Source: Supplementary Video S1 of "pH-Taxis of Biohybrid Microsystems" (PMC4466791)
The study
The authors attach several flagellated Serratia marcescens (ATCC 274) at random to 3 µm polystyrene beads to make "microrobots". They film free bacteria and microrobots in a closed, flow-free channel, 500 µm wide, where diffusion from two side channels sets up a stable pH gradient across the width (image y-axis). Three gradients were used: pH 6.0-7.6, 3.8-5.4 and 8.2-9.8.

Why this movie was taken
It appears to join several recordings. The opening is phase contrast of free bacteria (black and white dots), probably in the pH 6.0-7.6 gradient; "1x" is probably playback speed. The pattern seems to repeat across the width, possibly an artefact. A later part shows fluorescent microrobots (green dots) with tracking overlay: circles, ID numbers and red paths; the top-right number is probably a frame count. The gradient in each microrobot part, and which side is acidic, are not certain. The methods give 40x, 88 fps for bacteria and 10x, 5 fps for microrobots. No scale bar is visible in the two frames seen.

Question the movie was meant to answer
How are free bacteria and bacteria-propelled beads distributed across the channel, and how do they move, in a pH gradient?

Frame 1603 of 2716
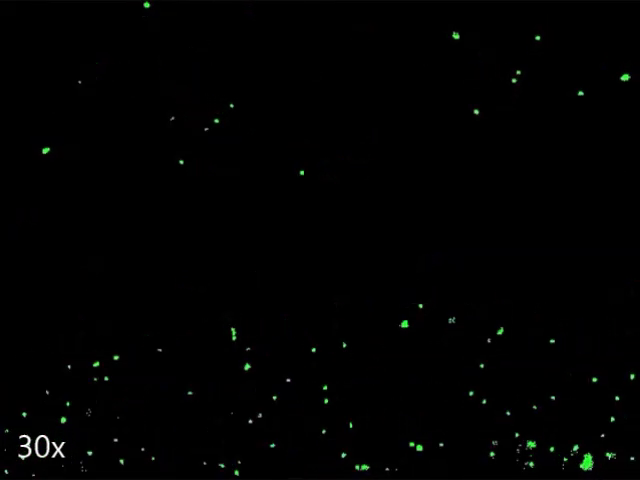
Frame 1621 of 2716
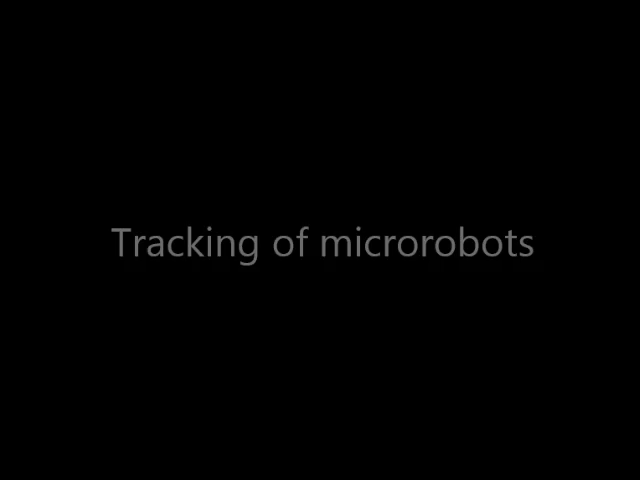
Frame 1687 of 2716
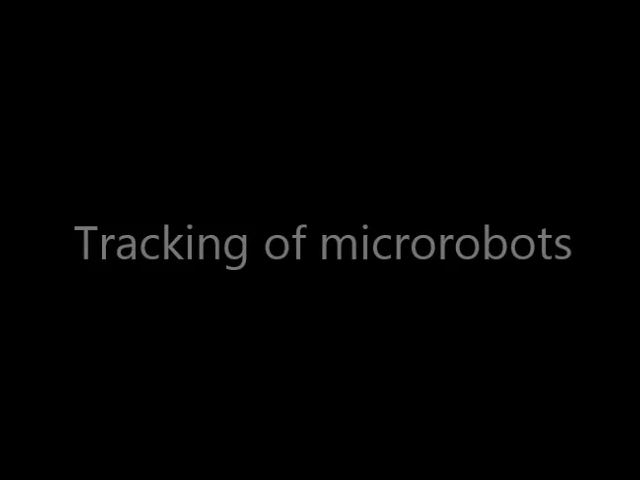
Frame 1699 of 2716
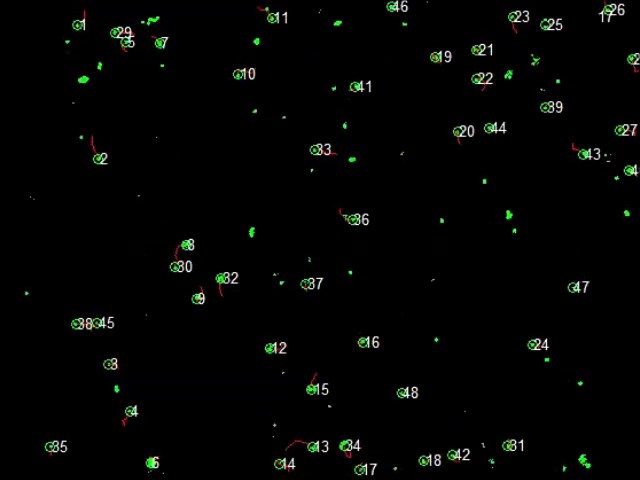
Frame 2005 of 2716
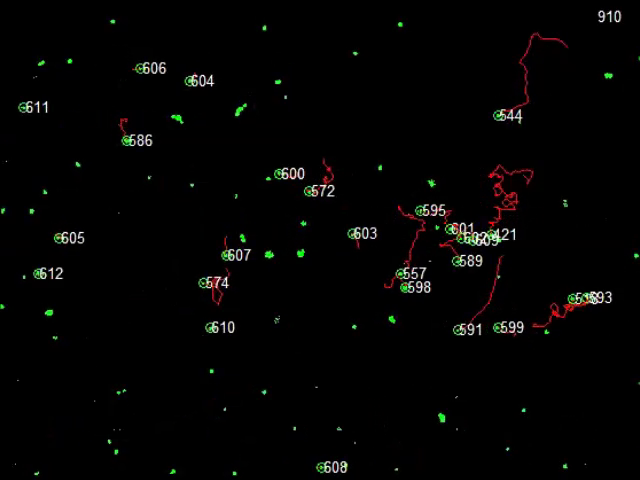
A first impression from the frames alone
The one-sided swarm ends in a fairly sharp inner edge instead of simply piling up against the wall. Seen: late in the recording (1536, 1603), microrobots fill roughly the last third of the width. Density rises quickly from an almost empty mid-channel and is only moderately higher toward the wall. The inner edge lies at almost the same place in both frames, and in the replay at 2436-2575 circled beads stop near it. Established: constant drift toward a wall, balanced by random turning, should give a profile that decays smoothly away from the wall. Inference: an edge with a broad plateau suggests that the pH response is strong outside a threshold pH and weak inside it, so cells beyond the edge no longer bias their runs. Balanced headings beside the margin in the earlier track count fit this. Crowding, an unfinished approach, or a field that cuts off the wall are alternatives.

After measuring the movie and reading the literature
Swarm's sharp edge is probably still moving
In one nine-minute film of bacteria-driven beads, the swarm's sharp inner border is real only near the end and is reached by a rear edge that swept across the channel at about half a micrometre per second, so it does not by itself mark a pH where the bacteria stop responding.

What cannot be tested comes first: there is one recording, it ends at about nine minutes, and no pH was measured in it. The direction "away from alkaline" is inferred from its likeness to Fig. 4b.

The sharp inner edge is there in the last 55 s. Density jumps at about 335 µm and a step beats an exponential at 3 of 3 detection thresholds. It is not a lasting feature: at 400-460 s an exponential does about as well. Nor is it a fixed place. The rear of the swarm sweeps from 167 to 317 µm between 200 and 520 s at 0.45 µm/s. All 5 density levels and all 4 strips of the image show this overall, with one of 12 strip fits flat. The paper's trajectory drift is about 0.5 µm/s. The reader's two frames are 67 s apart and hide a shift of about 30 µm. The simplest reading is a swarm caught while still leaving the unfavoured side.

Constant drift alone does not suffice. The late edge is sharper than in any of five simulated laws (ratio 4.7; highest 95th percentile 3.8), denser contours slow late, and 1 of 4 strips stops after 420 s. Early on, drift is 0.30 µm/s stronger in the upper half than in the lower, which 0 of 24 flat-drift runs reproduced, but the difference is gone after 250 s. Density modelling prefers declining drift. So the response probably weakens toward the favoured side.

Whether it weakens at a threshold cannot be told. For it: late beads inside the edge have balanced headings and no net drift, and the zone fills evenly. A simulated threshold still being approached also gives a moving edge, so motion alone does not refute it. Against it: one linking shows earlier wallward drift in the same band, though the other does not and a sideways flow disturbs the first window; simulated thresholds leave a peak at the edge. Beads keep moving, so jamming is unlikely. A cropped wall, and sorting by speed (Fig. 6), stay open.

The paper plots the migration and wall accumulation (Fig. 4) and notes a sharp alkaline border in another gradient, attributing it for free bacteria to a steep pH change. Bare beads did not drift in Gradient 1. A sister paper shows the same course in serine; theory permits position-dependent drift. What remains is a modest lead for a longer recording with shifted gradients.

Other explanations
1. Threshold with little response inside the edge (the reader's): about 20%. FOR: after 400 s beads at 350-430 px show 0.05 and 0.00 µm/s and 50-51% of movers head wallward; the simulated threshold's early upper-lower difference (0.18-0.42 over 8 runs) matches the measured 0.30 better than the gradual law (0.10-0.26); contours converge near 310-330 µm and the zone fills evenly. AGAINST: at 350-430 px the replay shows wallward drift at 260-400 s (0.32 [0.06, 0.54]), though the 30x linking does not (-0.09 to 0.24, all CIs include 0), and the early value (0.45) coincides with a sideways flow of -0.37 [-0.64, -0.04]. The simulated threshold leaves a peak at the edge, and its edge ratio (1.9, up to 2.7) is also too low.

2. Graded loss of drift: see above. It fits but does not reach the observed sharpness.

3. Crowding or stalling: under 10%. Rms step velocity in the zone stays 3.6-4.1 µm/s. Clusters at the wall allow local effects.

4. Cropped wall: about 40% as contributor. Fig. 4 scale bar gives about 430 µm by eye against a 500 µm channel; counts fall from 89 to about 60. It could hide a wall pile-up and make a false plateau.

5. Sorting: faster beads are more biased (Fig. 6), so fast beads leave first and slower ones remain. Untested.

6. Display or detection artefact: under 5%.

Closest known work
Nearest: PMC4466791 (source, opened). Same migration and drift; a sharp alkaline-side border is already noted in Gradient 1 and put down to a steep local pH change. Different: it is not described in this one-sided gradient, as a moving rear, or as drift against position.

PMC4995368 (opened in passages): same beads in L-serine; linear centre-of-mass drift to 7.5 min, then motile swimmers clustered at the wall. No inner edge in the passages read.

PMC4063634 (opened in passages): theory of steady-state distributions in chemical and pH gradients; allows position-dependent drift in E. coli, not a moving rear.

PMC5578741, PMC2924242 (abstracts only): analogies.

Left as new: rear-edge speed and a tentative fall of drift across the channel, in one recording.

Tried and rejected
Free sigmoid fits were unstable in early windows; contours were used. Midpoint-binned drift measures net flux, so start-binned drift was used. Link cutoffs truncate long steps: simulated 0.7 µm/s reads as about 0.5, and 30x linking gives lower speeds and mostly null zone drift. A two-level drift changing near 220 µm fitted density best, but a related simulated law (0.8 to 0.3 at 240 µm) gave too slow an edge, 0.24 µm/s. The density-fit threshold that started at 330 µm ended near 450 µm and fitted no better than constant drift; fits may be local minima. My earlier arguments that edge motion, and the wallward density slope, exclude a threshold were withdrawn after a check. The replay was rejected as a repeat.

